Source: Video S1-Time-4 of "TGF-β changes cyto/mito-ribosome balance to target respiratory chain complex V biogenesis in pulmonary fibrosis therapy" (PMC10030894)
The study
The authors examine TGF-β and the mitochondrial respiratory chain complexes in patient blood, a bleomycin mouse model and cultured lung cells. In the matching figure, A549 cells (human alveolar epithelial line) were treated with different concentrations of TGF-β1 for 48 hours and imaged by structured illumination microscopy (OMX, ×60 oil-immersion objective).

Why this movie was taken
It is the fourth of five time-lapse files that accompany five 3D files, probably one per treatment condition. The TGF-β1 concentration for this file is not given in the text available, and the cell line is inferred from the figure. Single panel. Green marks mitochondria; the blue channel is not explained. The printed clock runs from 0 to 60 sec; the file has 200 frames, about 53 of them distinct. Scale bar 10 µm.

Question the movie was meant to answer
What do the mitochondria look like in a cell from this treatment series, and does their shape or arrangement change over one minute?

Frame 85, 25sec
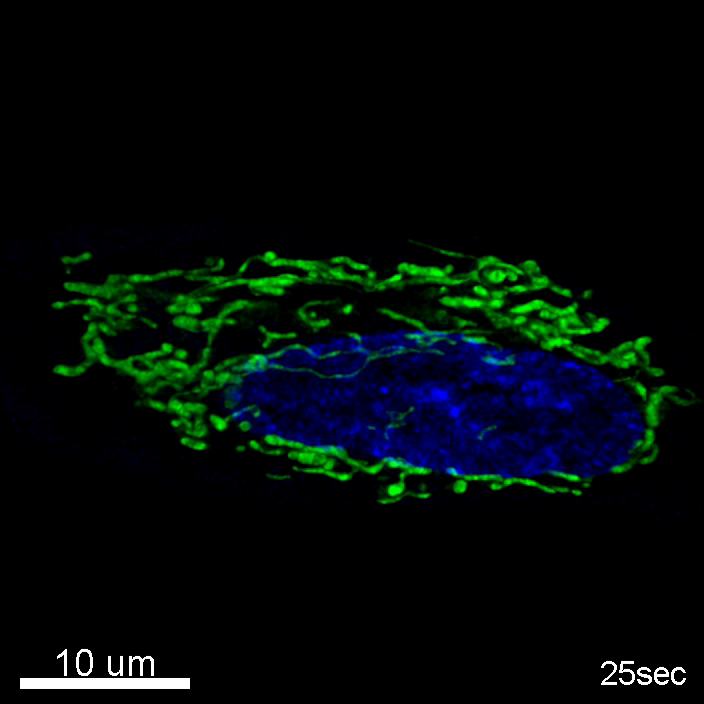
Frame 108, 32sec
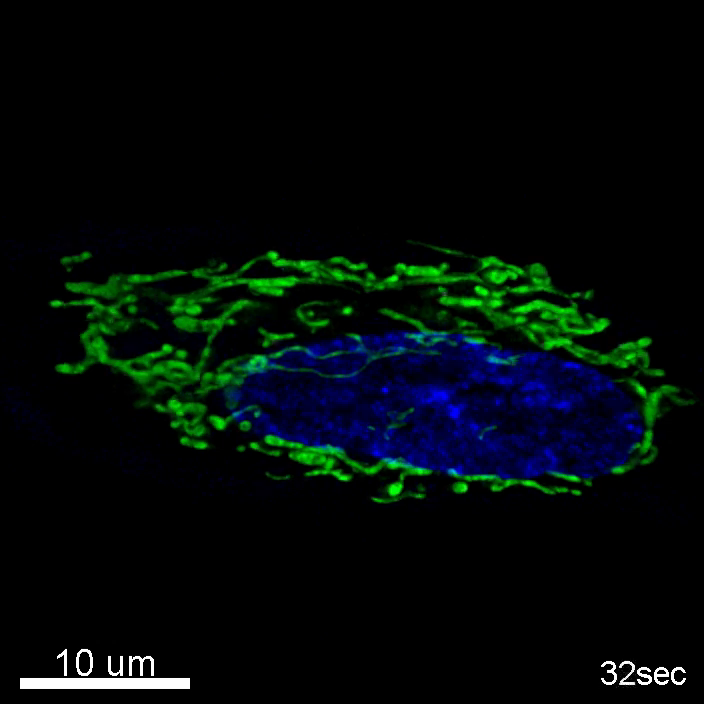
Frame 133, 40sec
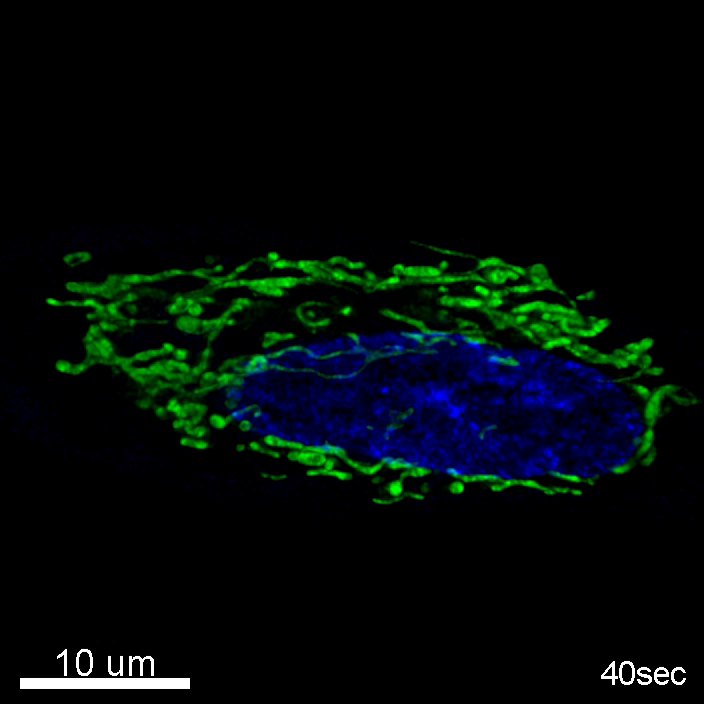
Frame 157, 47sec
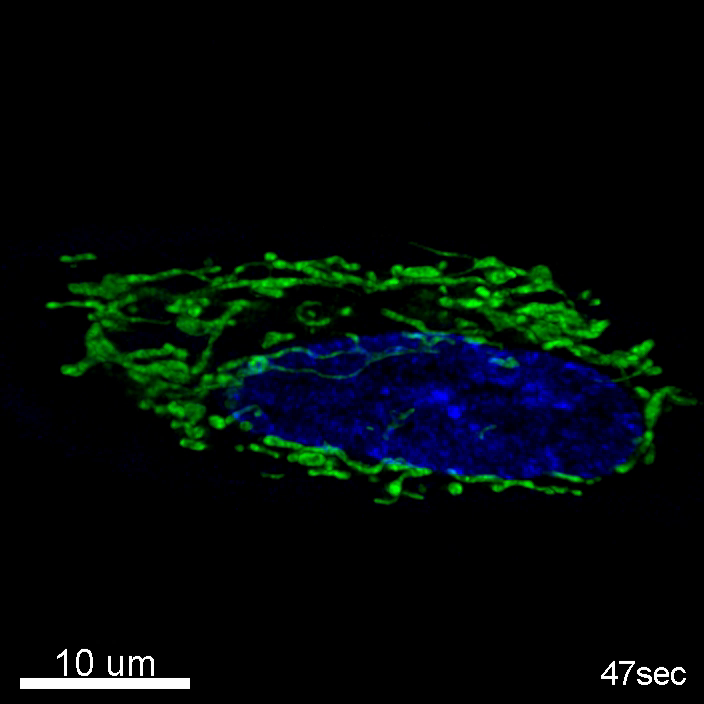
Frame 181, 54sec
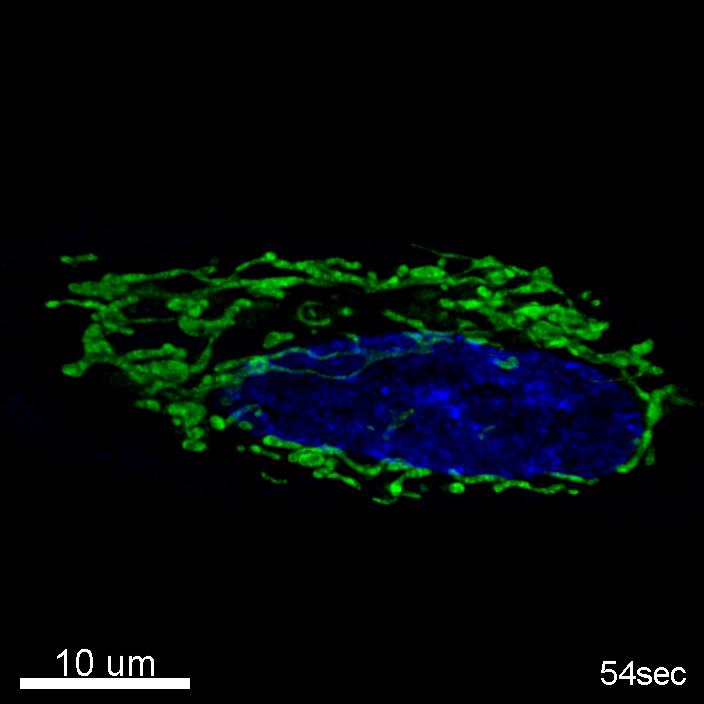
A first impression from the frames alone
Mitochondria thicken, close up and dim in one direction within about 35 s, while those over the nucleus are spared. Seen: from about 25 s the junction beyond the thick-rod end becomes a broad mass, and rods there and in the outer cluster lose the dark spaces between them while the marker dims. Thin tubules over the nucleus keep their width and the chromatin stays sharp, so whole-field defocus is a poor explanation. The earlier measurement gave about 16% more area near the thick-rod end between 7 and 58 s, and about one-sixth less marker signal over the whole cell. Known: illumination stress, permeability-transition opening or depolarisation can swell mitochondria in other systems. Inference: a subset is swelling, and the mitochondria by the nucleus resist it or are held thin. Whether TGF-β1 exposure sensitises this cell cannot be judged here.

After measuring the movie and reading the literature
Mitochondria swell during one minute of imaging
In four of five recorded lung cells, mitochondria widened by roughly 9 to 19% during one minute of imaging, which closely resembles the known swelling of dye-stained mitochondria under microscope light, although light was not tested as the cause here.

What cannot be tested comes first: there is no unlit control, no light dose, no dye name and no raw stack, so the cause of this change is inferred. The reported sparing of mitochondria over the nucleus does not hold as a class: in this cell they widen 24% against 21% elsewhere, and no difference is resolved in any of five cells.

The swelling itself is seen. Measured as full width at half maximum, the median tubule goes from 0.374 to 0.440 µm in a minute, +18% (bootstrap 1.12-1.28). Darkening the first frame by 20% does not move the measure. It is progressive, without a start at 25 s, and uneven: 64 of 89 small tiles widen and 17 narrow by over 5%, and the right tip does not change. Single organelles change form: a Y fills into a leaf, a rod becomes a blob. Green signal falls 18-19% over the whole cell. Thin tubules over the upper nucleus widen only 9%, in this one cell.

Widening is clear in 4 of 5 time-lapse cells: Time-2 1.13, Time-3 1.19, Time-4 1.18, Time-5 1.09. Time-1 is borderline, 1.07 (1.00-1.11), and starts with ballooned mitochondria. Dimming accompanies it in three of those four; Time-2 brightens by 4%.

Focus was tested. Nuclear sharpness declines 2-3% in the four swelling movies and not in Time-1, which counts for drift. But a blur that widens tubules by 11% would lower it about 42%. Whole-field blur is therefore excluded; local axial movement of mitochondria is not.

The ordinary reading is light damage, about 75%. Dye-stained mitochondria in live structured illumination are known to swell and lose signal (PMC8161535), and photosensitised HeLa mitochondria swell at about 50-75 s, some first (PMC10691360). That second paper also found unsensitised cells unchanged after 60 s at low power, so the light must have been stronger, or the cells more sensitive, for this to apply.

The letter and Fig. 1h present these cells as treatment morphology and describe swelling by electron microscopy; neither mentions change during recording. The supplementary PDF was not supplied. By cell shape this is the 5 ng/ml cell. Sensitisation by TGF-β1 cannot be judged from one cell per dose, without dose order. What remains is a caution: width in four of these five films depends, by about 9-19%, on when in the minute one measures.

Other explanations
(1) Focus or axial movement of parts of the cell: about 12%. For: nuclear sharpness drifts down 2-3% in all four swelling movies (rho -0.39 to -0.73) and not in Time-1; raw z-stacks unavailable. Against: blur large enough to widen tubules 11% would cost the nuclear stain about 42%, so whole-field blur is excluded; single organelles change shape. Local axial movement of mitochondria alone is not excluded. (2) SIM reconstruction of falling signal: about 5%. Against: Time-2 widens while its signal rises; brightness scaling has no effect. The reconstruction itself cannot be rerun. (3) Swelling caused by 48 h of TGF-β1 and independent of light: under 5%; a trend within one minute would be a coincidence in four cells. (4) TGF-β1 or complex V loss sensitises mitochondria to light: cannot be tested, one cell per dose. (5) Mitochondria near the nucleus resist swelling: not supported in any of 5 cells as a class.

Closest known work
Nearest, PMC8161535 (passages opened): extensive illumination induces rapid mitochondrial swelling, shown with MitoTracker Green in fibroblasts and MitoTracker Red in COS-7 by Hessian-SIM, with inner width and fluorescence loss measured. Same: live SIM, swelling and dimming. Differs: other cells, known dye, far larger widening. PMC10691360 (passages opened): Fast-SIM of HeLa with MitoTracker Green; with a photosensitiser, swelling at about 50-75 s, first in certain mitochondria; controls unchanged at 60 s. Same: time scale, unevenness. Differs: added photosensitiser. PMC8114953 (listing only): review of phototoxicity in super-resolution imaging. PMC9527904 (listing only): perinuclear mitochondria in failing heart cells are more susceptible to depolarisation. Left as new: only the setting, A549 cells of this TGF-β1 series.

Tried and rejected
Fixed-threshold area: dimming makes it fall while tubes widen. Onset at 25 s: rise is gradual. Sparing over the nucleus: difference interval includes zero in all five cells (Time-2 has too few points there to judge). Protection or excess near the nucleus: distance bands are mixed; within 2 µm Time-3 is 1.02 and Time-5 1.10, with wide intervals, against 1.24 and 1.26 in Time-2 and Time-4, so no gradient is claimed. The single-frame Time-3 over-nucleus value of +56% shrinks to +41% with pooled frames. Brightness and noise: no effect on width. Whole-field blur: excluded by nuclear sharpness. My first draft called nuclear sharpness unchanged within 1% in sister movies; a check shows a 2-3% decline. The perinuclear ring was too inconsistent to use.

